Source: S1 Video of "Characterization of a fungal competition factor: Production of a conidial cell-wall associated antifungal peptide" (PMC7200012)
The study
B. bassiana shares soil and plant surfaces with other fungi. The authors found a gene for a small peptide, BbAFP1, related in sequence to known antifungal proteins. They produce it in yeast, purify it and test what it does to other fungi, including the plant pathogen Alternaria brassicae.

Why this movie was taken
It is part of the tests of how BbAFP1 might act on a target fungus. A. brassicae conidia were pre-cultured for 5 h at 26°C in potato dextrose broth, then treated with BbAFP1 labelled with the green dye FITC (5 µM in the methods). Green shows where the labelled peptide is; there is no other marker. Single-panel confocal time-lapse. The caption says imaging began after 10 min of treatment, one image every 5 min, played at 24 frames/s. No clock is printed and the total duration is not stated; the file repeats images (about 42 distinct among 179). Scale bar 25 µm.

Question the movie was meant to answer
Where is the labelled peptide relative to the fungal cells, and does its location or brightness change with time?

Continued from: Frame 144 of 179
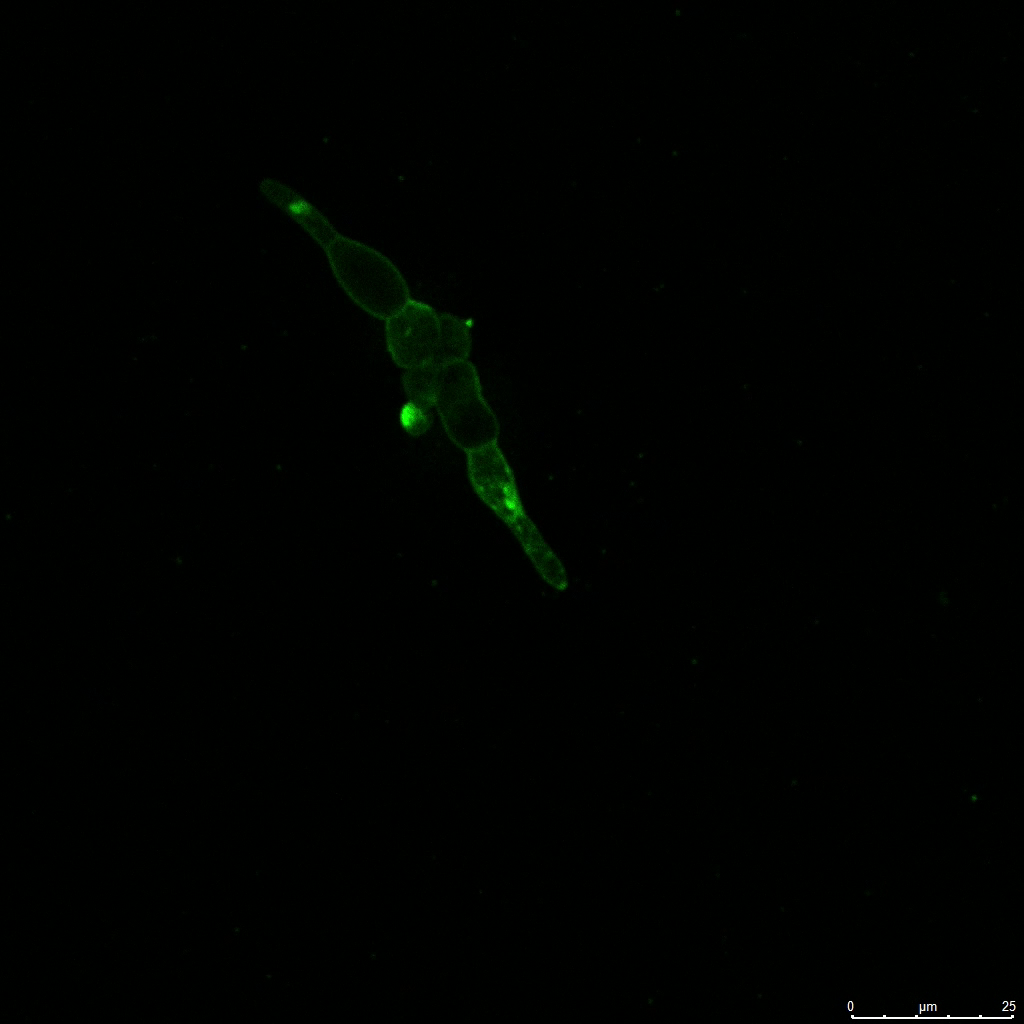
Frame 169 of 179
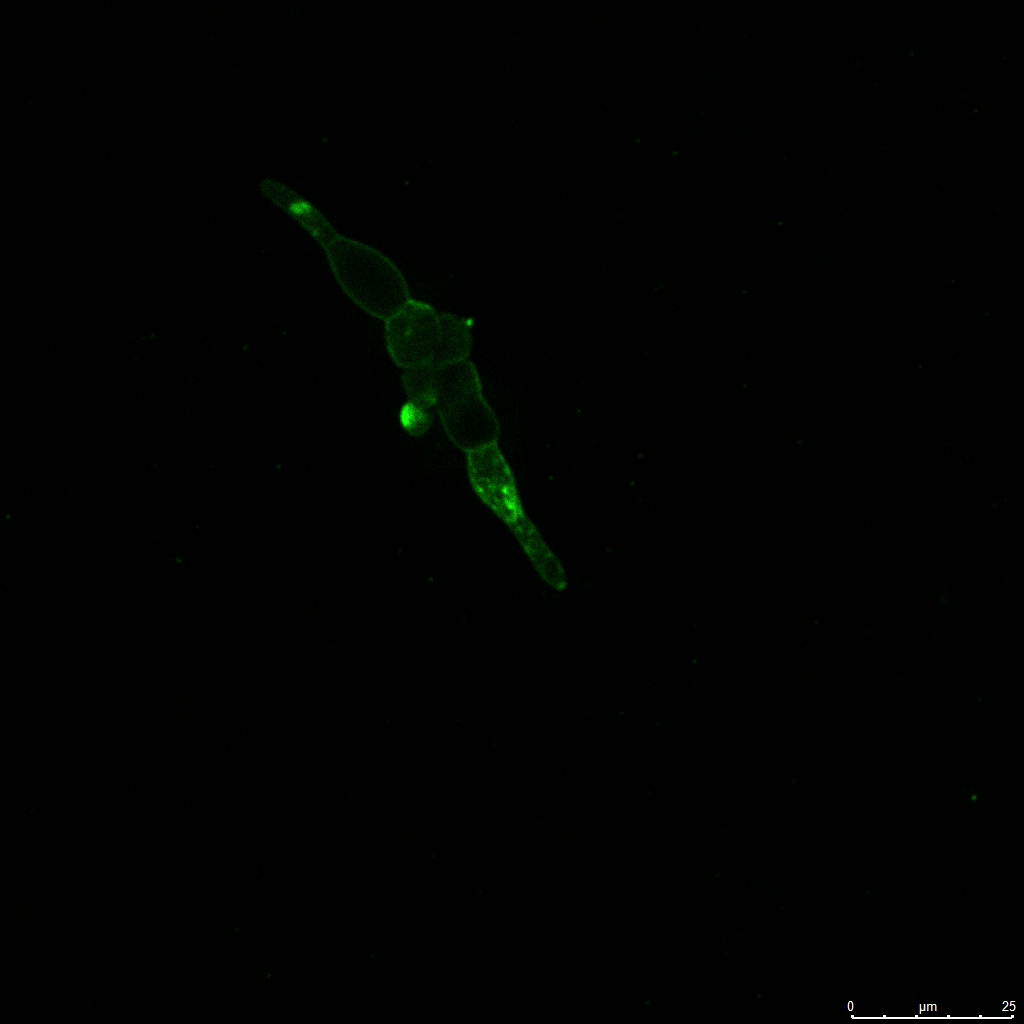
BbAFP1 keeps entering the permeated compartment over the next 15 min while also concentrating on internal structures. The middle of the swollen compartment gains about another third in label and the part near the septum about a fifth, whereas the tube, labelled earlier, scarcely changes. The filling therefore seems to run from the tube toward the septum. The pattern also becomes more granular: the fragment beside the large body tightens into a bright punctum, another spot strengthens against the opposite envelope, and the core becomes less distinct from the labelled material around it. Peptide is probably binding organelle membranes or condensing with cytoplasmic material as more arrives. Live vesicle traffic could also produce puncta, but these mostly brighten in place.

A dim region near the septum, perhaps a vacuole, still takes up less label. The neighbouring compartment remains dark, so the septum still confines the change.

Other sites are loading too. In the opposite tube the deposit enlarges further and a faint spot appears toward the base without general filling, a possible early redistribution. A spot also strengthens in the spore cell adjoining the lateral cell, beside that cell's persistent patch. Neither tube lengthens. Without a viability marker, loss of the barrier cannot be equated with death.

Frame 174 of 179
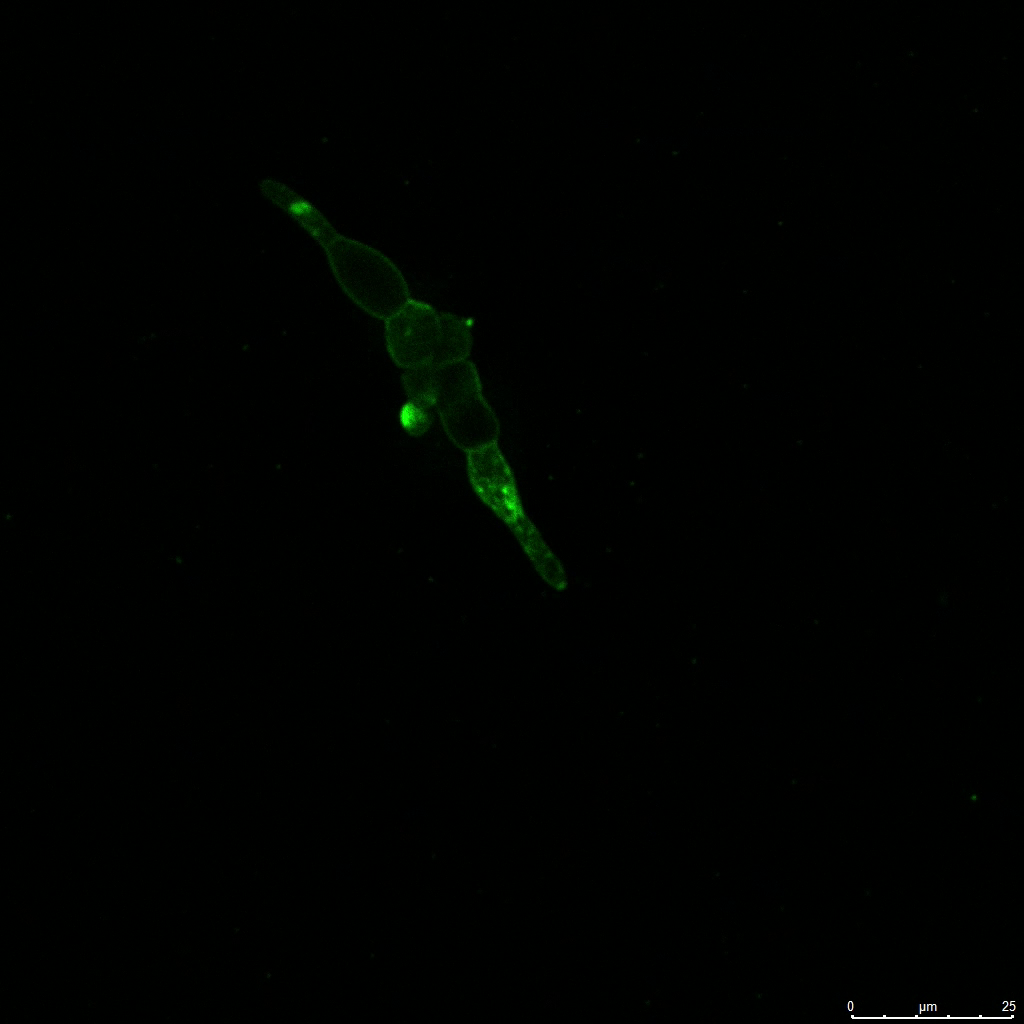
The movie offers no new observation here: this is the same image of the germling, about 80 min into treatment, still being shown. The lack of movement therefore says nothing about whether the cytoplasm has stopped moving, vesicles are still travelling or entry has slowed.

The final state is nevertheless informative. BbAFP1 is on every outline but inside one cell unit only, where a bright core and neighbouring puncta lie in a labelled, granular interior with dark rounded gaps. The compartment across the septum remains dark, and the opposite tube, although shrunken and carrying a large deposit and a faint basal spot, has not filled. Permeation therefore differs from cell to cell: surface binding alone does not predict entry.

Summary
A germinating *Alternaria* spore is a chain of cells divided by septa, each enclosed by a wall and membrane that can bind a peptide without admitting it. The movie holds 15 different images, each repeated for half a second, so at 5 min per image it spans about 10-80 min of treatment.

BbAFP1 already coats the envelope and septa in the first image, with a few focal deposits. From about 25 to 50 min, the deposit at one germ tube's base rounds up and then extends along the inside of its swollen compartment, while the rest of that cell unit stays dim. Peptide collects at the same tube's tip by 45-50 min, and puncta stand out along the tube by about 55 min. From about 55 to 80 min, label spreads progressively through the tube and then the swollen compartment, with the largest step between 60 and 65 min, probably as a plasma membrane or a peptide-loaded vacuole failed. It ends granular, probably bound to organelles or cytoplasm.

Neighbouring compartments remain mostly dark. Neither germ tube lengthens; both narrow by about 30%.

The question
The movie largely answers it for this one germling. BbAFP1 is on the cell envelope throughout (frame 1 onward), gathers locally just inside it (frames 37-97), and then enters one cell unit broadly (frames 121-174). Location and brightness both change, but unevenly: the coat away from that unit dims by about a quarter, perhaps through bleaching or peptide loss, while the focal deposits and one interior brighten. The opposite tube's deposit gains about fourfold. The lateral cell's patch grows mostly in the first 15 min, although its brightest part saturates.

The movie cannot separate wall from membrane, identify the internal bodies, or show whether entry causes death or follows it. It shows one germling in one focal plane, without a free-dye control or an untreated germling followed for as long.

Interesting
1. *Narrowing before entry.* The affected swollen compartment narrows from early on, about 6% by 30 min and 20% by the end. The opposite tube also shrinks, without filling. The neighbouring swollen cells keep their width or widen slightly. Water or turgor may be lost before peptide enters visibly. The narrowing is clear and differs between cells, which argues against simple drift; the cause is a guess, and tilt could contribute. Z-stacks with a wall dye, plus osmotic support, would test this.

2. *A focal deposit precedes entry.* The cell unit that fills had the growing deposit at its tube base, so this may be an entry site or a vacuole that later bursts. The sequence is clear here, but causation is uncertain: the opposite tube's deposit also grows, yet that tube has not filled by 80 min. Vacuole and membrane dyes, propidium iodide and endocytosis inhibitors, imaged faster across many spores, could distinguish these.

3. *Entry differs between cells.* Adjacent compartments carry coats, yet one fills and its neighbour does not. The difference is clear in this germling; greater susceptibility of tip-bearing cells and plugged septal pores are guesses. In the study's BbAFP1 plus H2DCFDA movie, cells of another germling also light up at different times, although that signal mixes the oxidation dye with any FITC peptide. Counting entry by cell position, imaging a Woronin-body marker and laser-wounding single compartments would test them.

